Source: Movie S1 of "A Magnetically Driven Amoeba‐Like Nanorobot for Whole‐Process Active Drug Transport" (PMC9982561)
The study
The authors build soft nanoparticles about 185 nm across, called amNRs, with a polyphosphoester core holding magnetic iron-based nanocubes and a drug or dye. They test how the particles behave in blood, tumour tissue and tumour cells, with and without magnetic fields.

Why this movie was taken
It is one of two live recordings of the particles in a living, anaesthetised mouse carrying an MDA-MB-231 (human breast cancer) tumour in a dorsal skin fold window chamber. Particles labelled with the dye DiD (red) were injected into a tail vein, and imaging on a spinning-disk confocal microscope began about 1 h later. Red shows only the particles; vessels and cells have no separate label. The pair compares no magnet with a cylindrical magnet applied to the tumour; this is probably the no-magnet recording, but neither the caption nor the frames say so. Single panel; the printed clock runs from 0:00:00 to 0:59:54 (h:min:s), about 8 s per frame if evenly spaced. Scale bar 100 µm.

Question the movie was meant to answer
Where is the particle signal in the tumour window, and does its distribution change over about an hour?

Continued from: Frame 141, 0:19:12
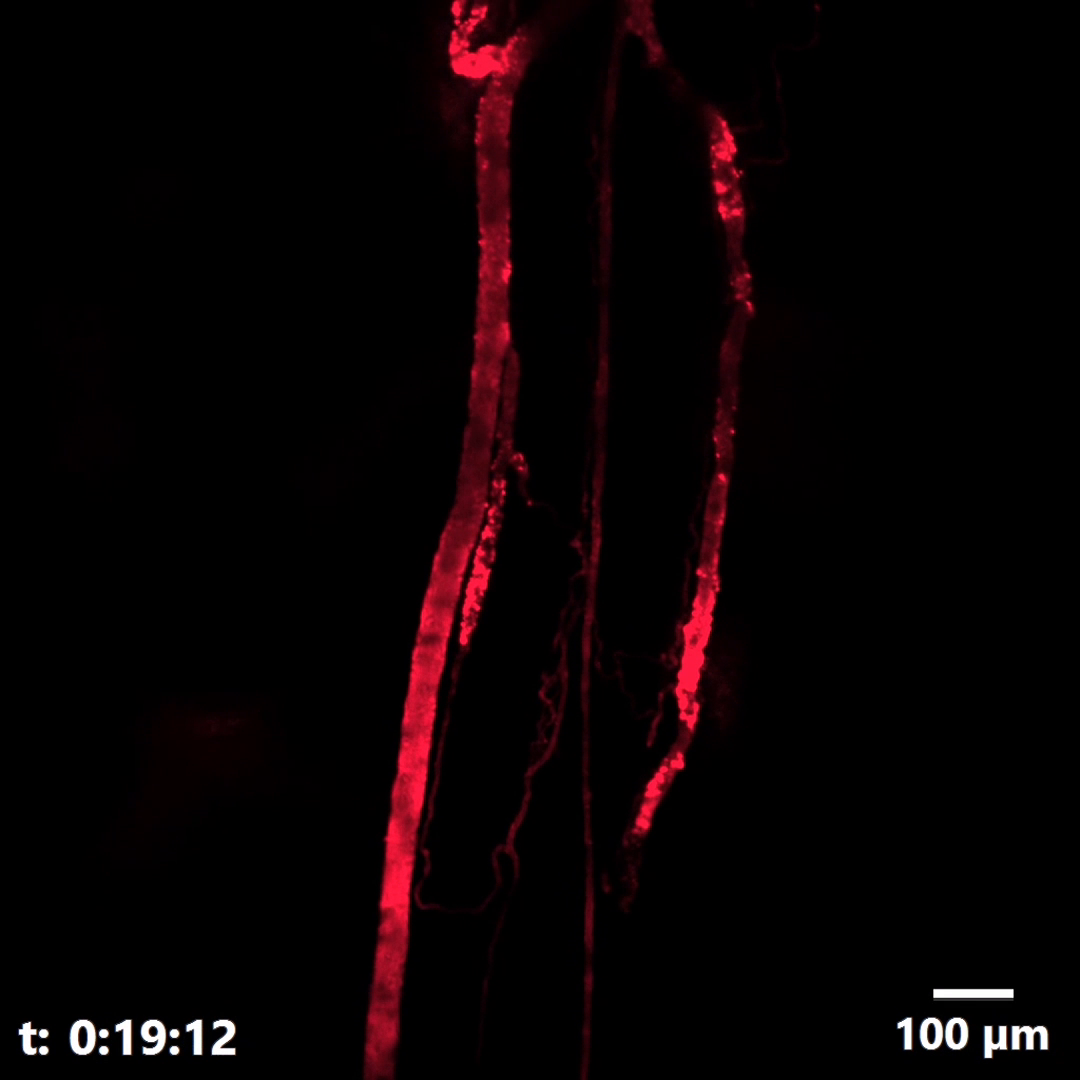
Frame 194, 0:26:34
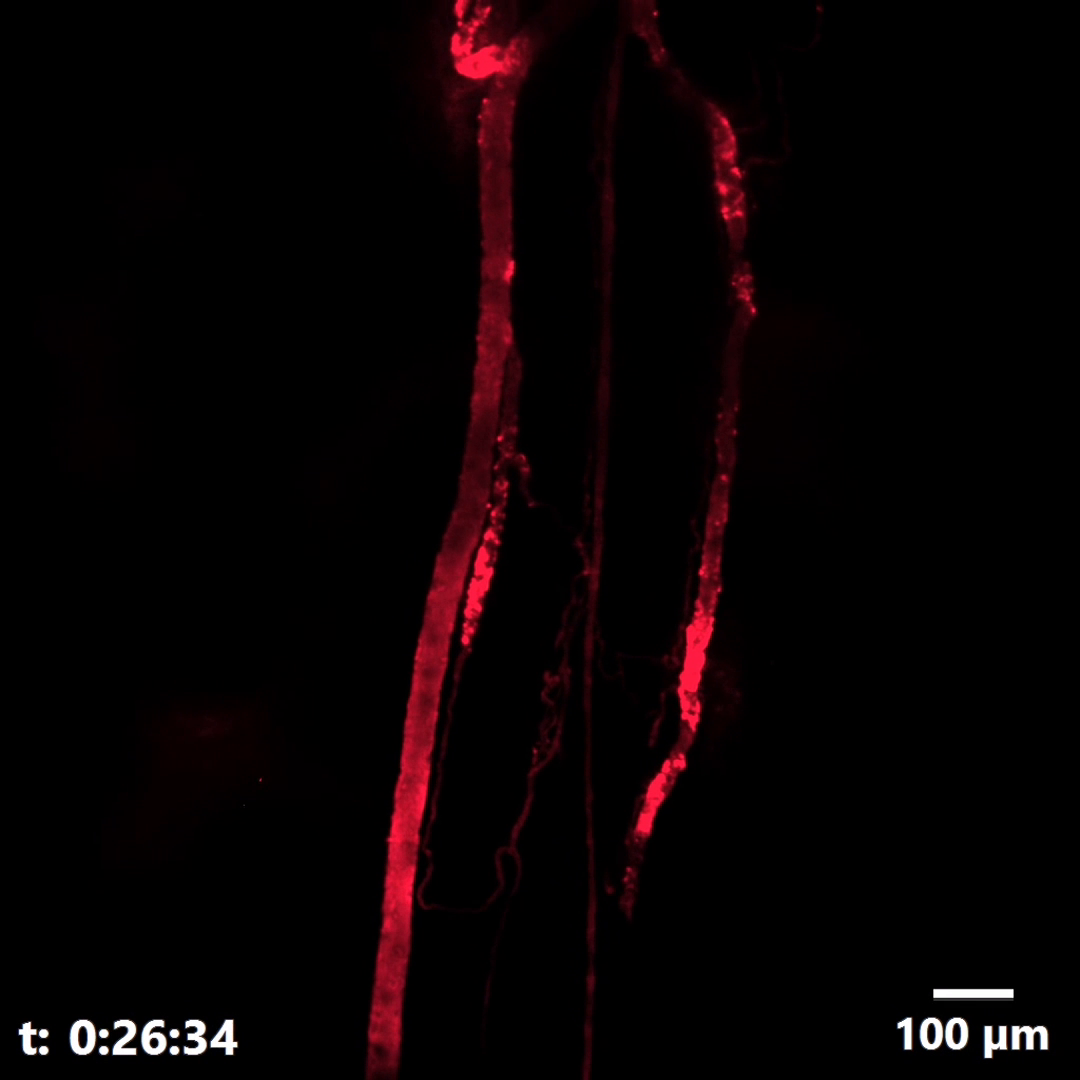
The balance between circulating and retained amNRs may be shifting. The blood signal falls by roughly a fifth along the whole wide vessel, above and below the bend, during these seven minutes, whereas the grain packs stay bright. Phagocytes elsewhere could be slowly removing particles from blood while those already held here remain. Bleaching alone fits poorly, because flowing blood is renewed while fixed grains are not, but the vessel's brightness also flickers from frame to frame as the tissue moves, so focal drift or saturated grains hiding their own loss could contribute.

In the middle of the side channel and in the far vessel's lower row, grains merge gradually into more continuous masses without moving along the vessel. This strengthens the earlier hint of continued local capture, by adherent phagocytes, endothelium or growing aggregates. Distinct grains also show beyond the far vessel's tapering end and at the top of the side channel, though focus may be revealing them.

The faint tissue haze spreads: its detectable area grows by about 30%, and it roughly doubles in brightness beside the coiled deposit at the wide vessel's end. Slow escape of particles or released dye fits this, although light from out-of-focus deposits probably adds to the haze closest to them.

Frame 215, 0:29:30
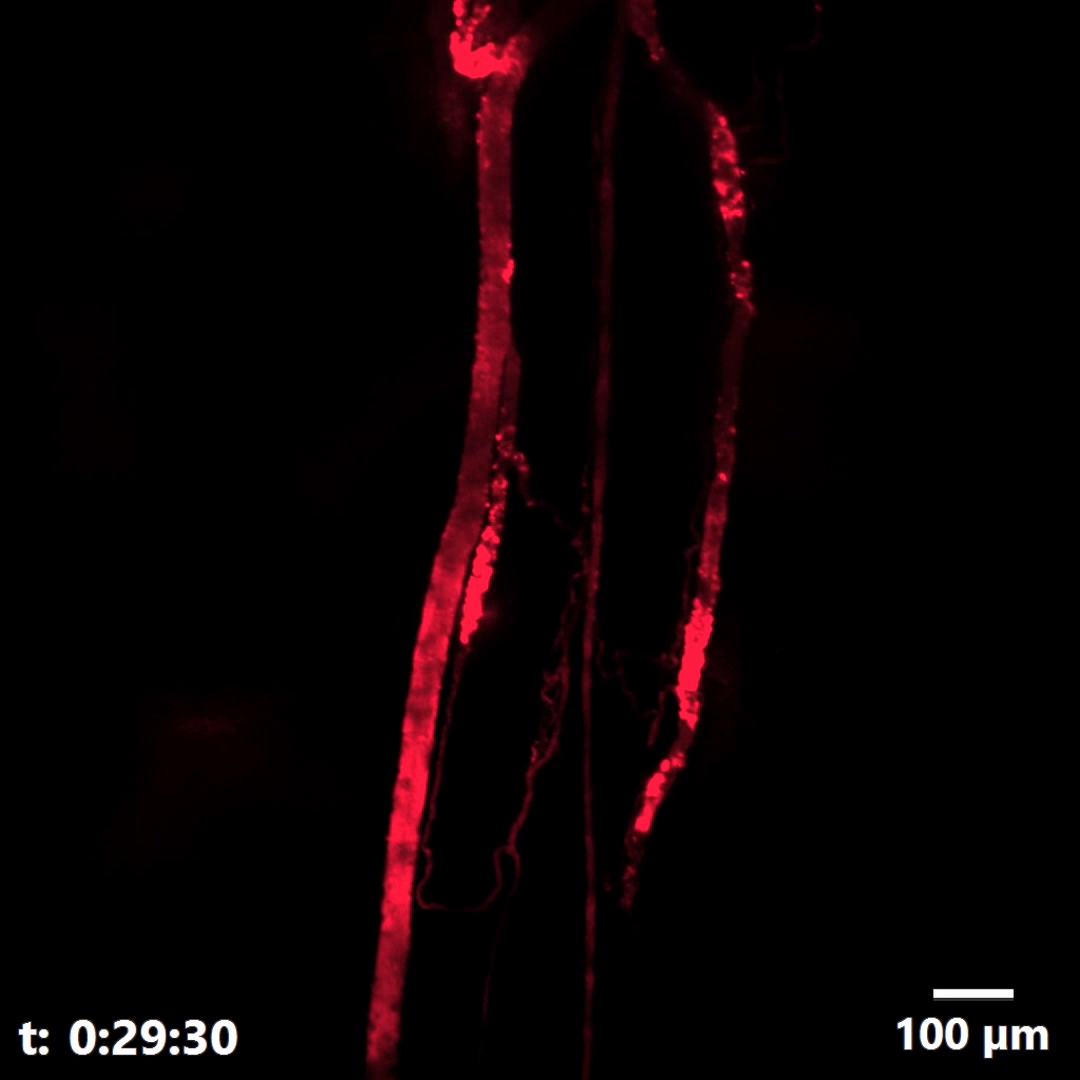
Circulating amNRs still fill the wide vessel, and its blood signal rises modestly above as well as below the bend over these three minutes. Much of the apparent recovery is a single brighter frame at the end, when the tissue has moved by about 2 µm. The signal flickers like this from frame to frame, together in several vessels, so breathing or muscle tone probably carries them through focus. Neither this rise nor the preceding decline can safely be read as a change in how many particles circulate. Dark patches in the lumen hold their places for many seconds, as attached cells would.

Retention looks firmer in the side channel, where the lower grains fuse into a brighter, nearly continuous mass. The far vessel's lower row looks more broken up and the segment beyond it is fainter, so capture is not supported at both sites. A glow beside the side channel's lower end stays next to the brightest grains and is probably mostly out-of-focus light.

An elongated bright body also begins to stand out at a kink of the winding capillary, perhaps a particle-laden leukocyte or a small aggregate. The faint tissue signal continues to widen slowly.

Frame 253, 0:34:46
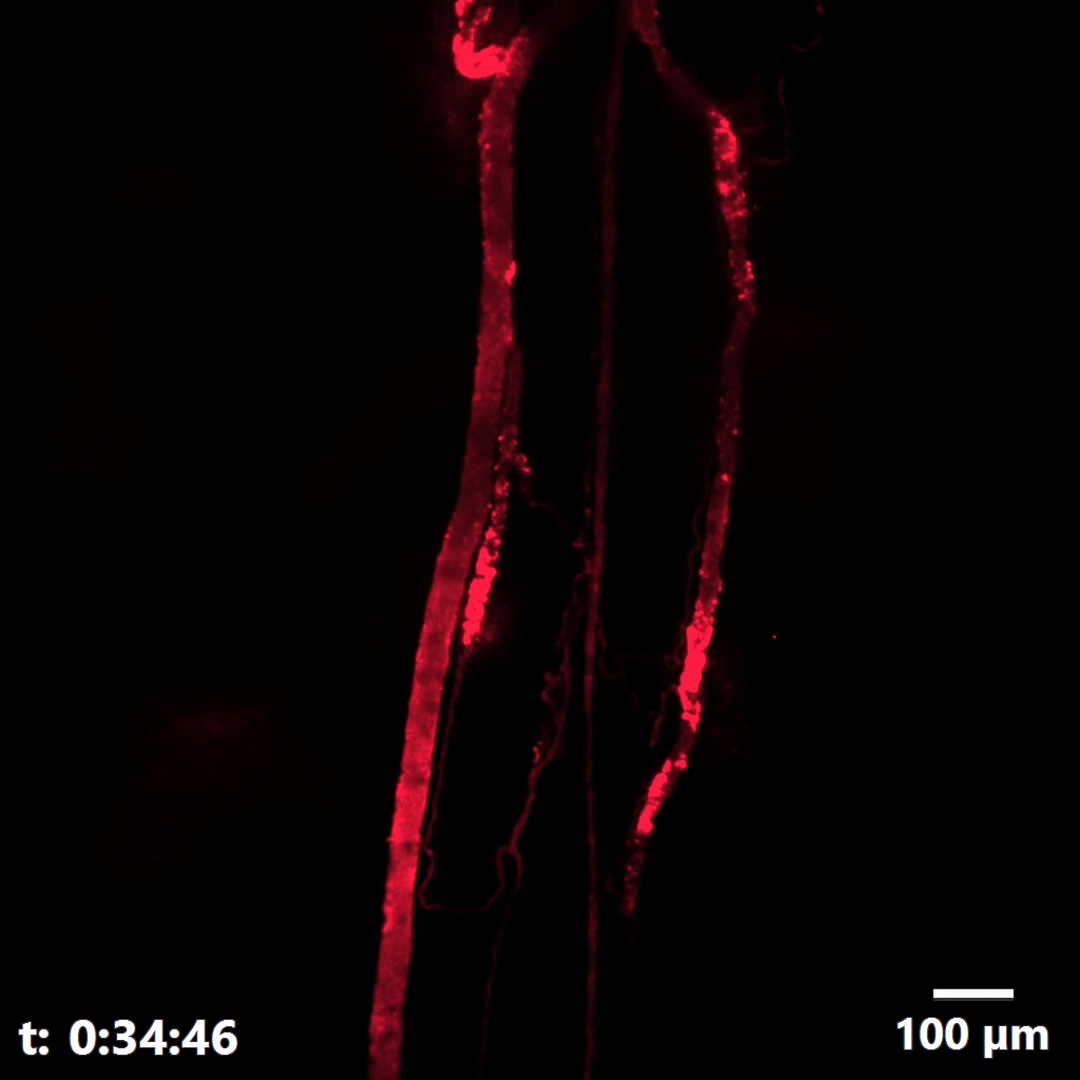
A particle-bearing object is moving through the tissue, apparently outside the vessels. A tiny spot roughly 75 µm from the far vessel, faint at first and bright by about 0:33, travels about 20 µm in these five minutes, some 4 µm per minute, while grains in the nearby vessel stay still. A crawling phagocyte carrying amNRs fits this pace better than a leak, although movement along an unseen capillary is possible. In other tumours, neutrophils and monocytes take up nanoparticles and carry them out of vessels (PMC10674452).

In the wide vessel, blood signal brightens slightly near 0:31, then returns, with frame-to-frame flicker as large as any trend, so neither clearance nor recovery is shown. The retained deposits keep their positions. Grains at the upper end of the far vessel's topmost cluster look brighter and more merged, but nearby capillaries sharpen too, so focus could explain it. The bright body at the kink of the winding capillary stays there.

Diffuse signal outside the vessels grows in area by about a quarter, now including tissue on both sides of the side channel. The glow at that channel's lower end also strengthens. Slow leakage is the simplest reading, with some out-of-focus light near the brightest grains.

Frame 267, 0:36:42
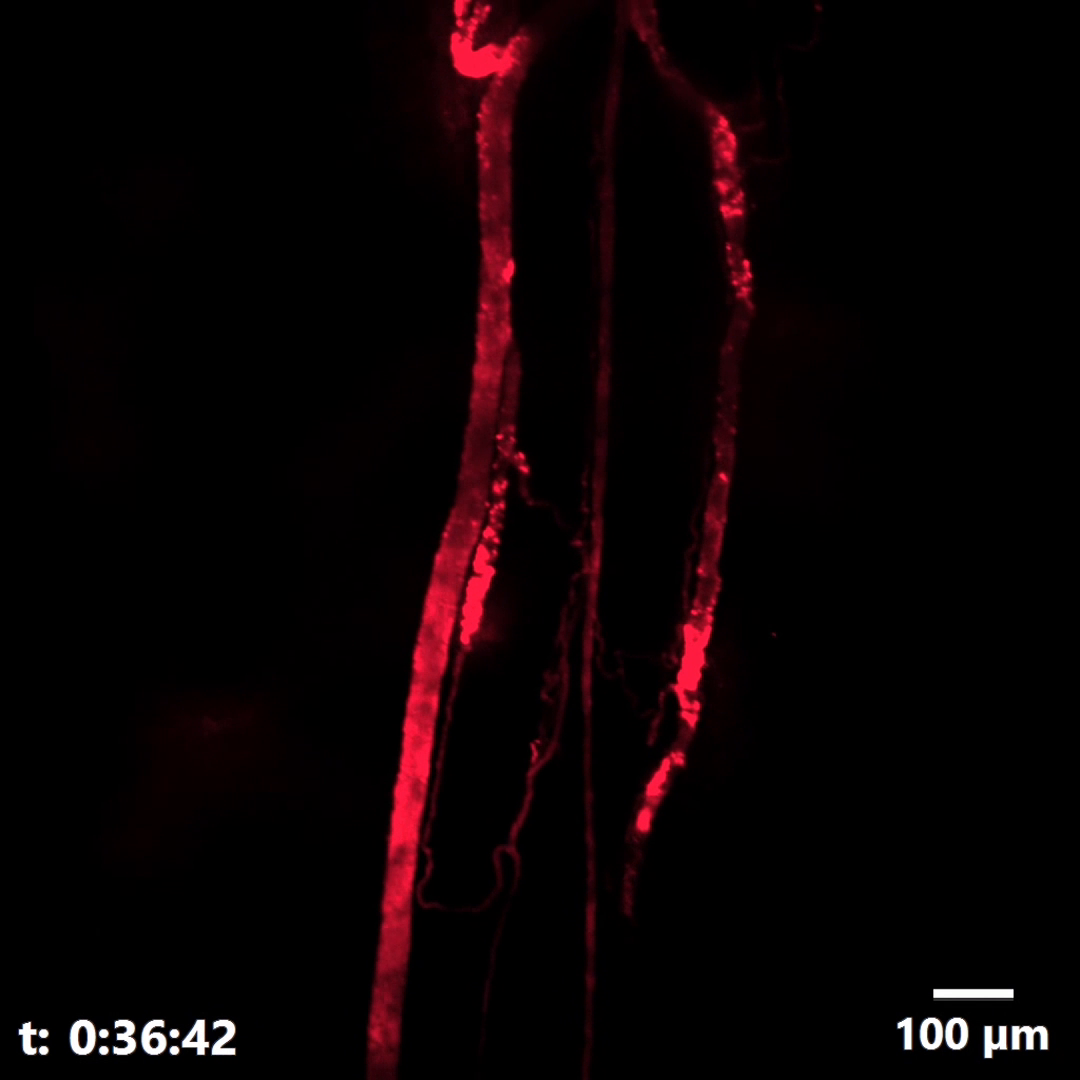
The amNRs still circulate through the wide vessel, and no lasting change in their blood signal appears over these two minutes. The stretch below the bend is brighter at the end, but this is one frame after a run of dimmer ones and comes with a tissue shift of about 2 µm, so a vessel moving through focus explains it. The patchy bands across the brighter blood fit the slow-moving cells that exclude particles there.

The retained deposits keep their positions without clear net growth. Grains in the far vessel's topmost cluster are more separated again, so the merging I noted at 0:34:46 was probably focus rather than further capture.

The tiny spot outside the far vessel, which had been moving, now pauses and fades in place. Alternating runs and pauses fit a crawling, particle-laden cell, and fading could mean that it is leaving the focal plane. The diffuse tissue signal around the vessels rises slightly again, by about a tenth in area, while the blood flickers, so it is not simply following focus.

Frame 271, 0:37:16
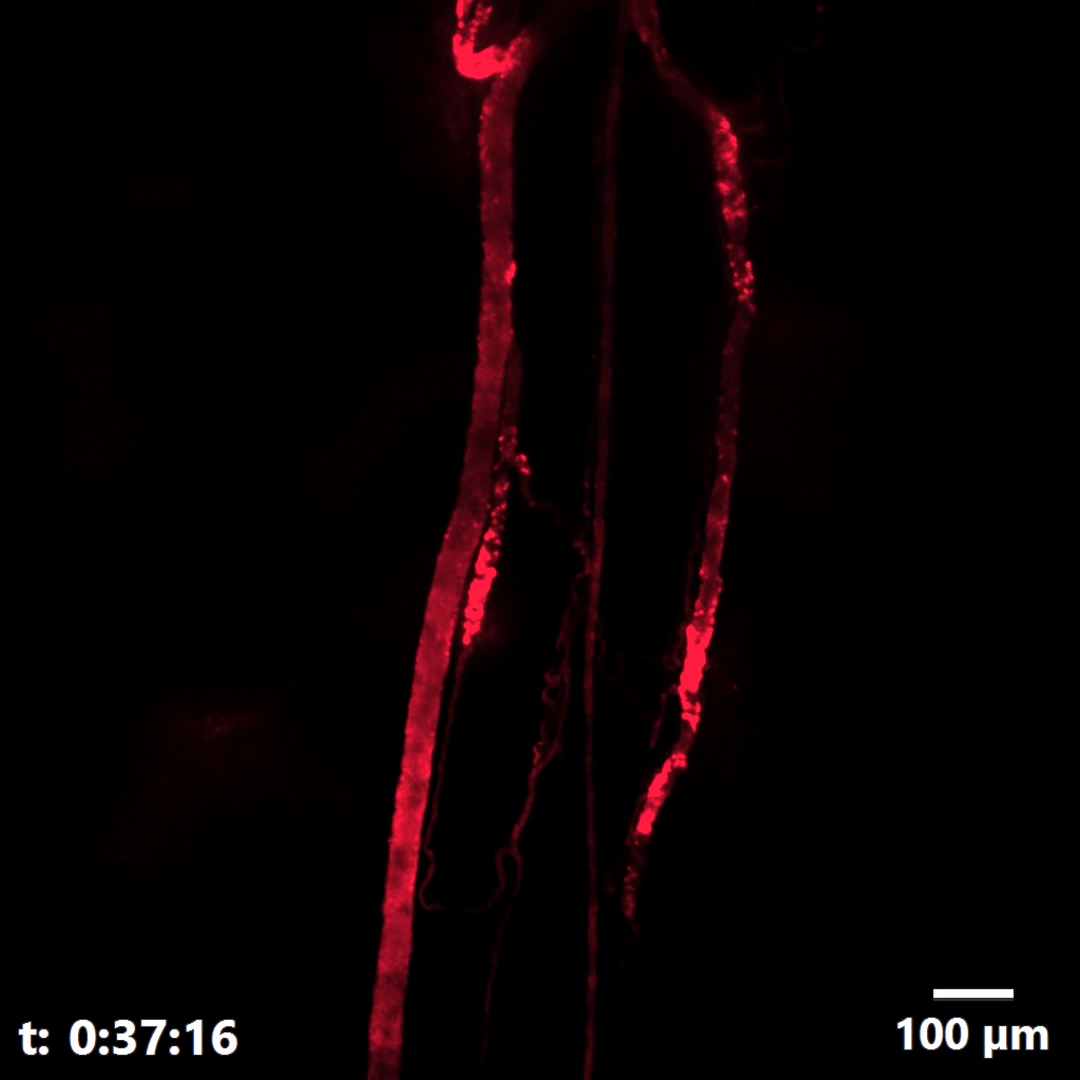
The amNRs stay in the same vessels over these 34 s, while the blood signal in the wide vessel below the bend drops back within a single frame, about 8 s, undoing the brief brightening I noted at 0:36:42. Other vessels change with it: fine capillaries between the straight and far vessels dim, small loops along the winding branch sharpen, and the speckled segment beyond the far vessel's tapering end extends slightly. The tissue shifts sideways by about 2.5 µm at the same moment. Vessels at different depths gaining and losing signal together favours focus, changed by tissue movement, over clearance or a changing mix of cells and plasma.

The grain packs keep their order and spacing, as expected of retained particles, and the dark gaps in the wide vessel keep theirs, as expected of attached cells. As the tiny spot outside the far vessel fades, another appears closer to that vessel at about 0:37:00, inside the faint haze there, and then dims in place. It could be a particle-laden cell or unseen capillary passing through focus.

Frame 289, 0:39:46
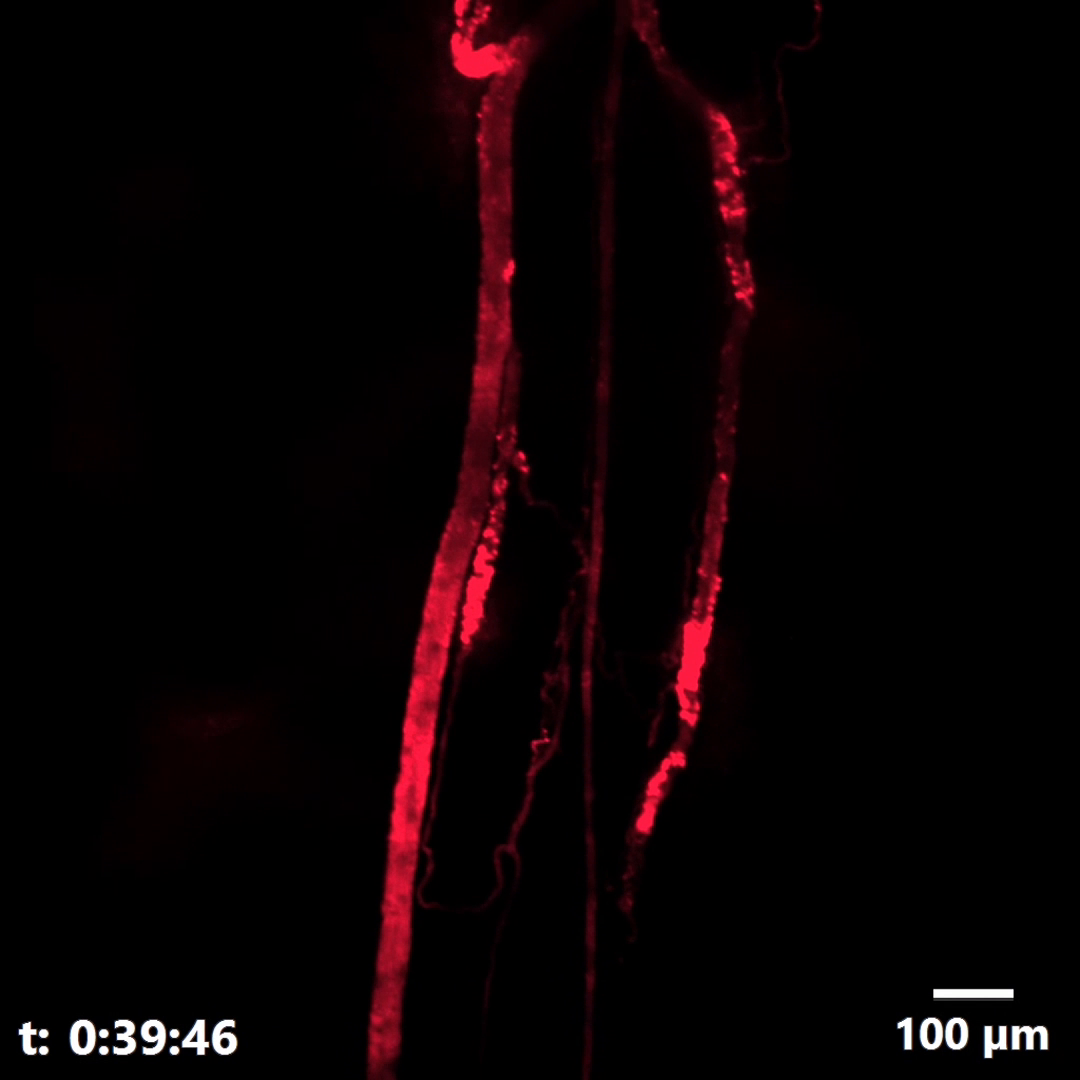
A bright body in the winding capillary is changing shape. It has lain at a kink there for several minutes as an elongated streak, and by 0:39:46 it is bent, reaching from the kink into a short side branch. A particle-laden leukocyte working its way through a narrow vessel would look like this; a deformable plug of aggregated particles is also possible. Either would obstruct flow in such a thin capillary for a time.

The amNRs otherwise stay in the same vessels. A thin capillary beside the far vessel's topmost cluster now carries enough signal to be traced to its junction there, appearing within one frame at about 0:38:56 and staying. Plasma with particles may have re-entered it, since tumour capillaries often flow intermittently, but without a visible filling front movement into focus is at least as likely.

Blood signal in the wide vessel flickers by a quarter or more between neighbouring frames, so the brighter final frame is no sign of recovery. The retained grains keep their positions. The diffuse haze in the tissue neither fades nor clearly grows over these two and a half minutes.

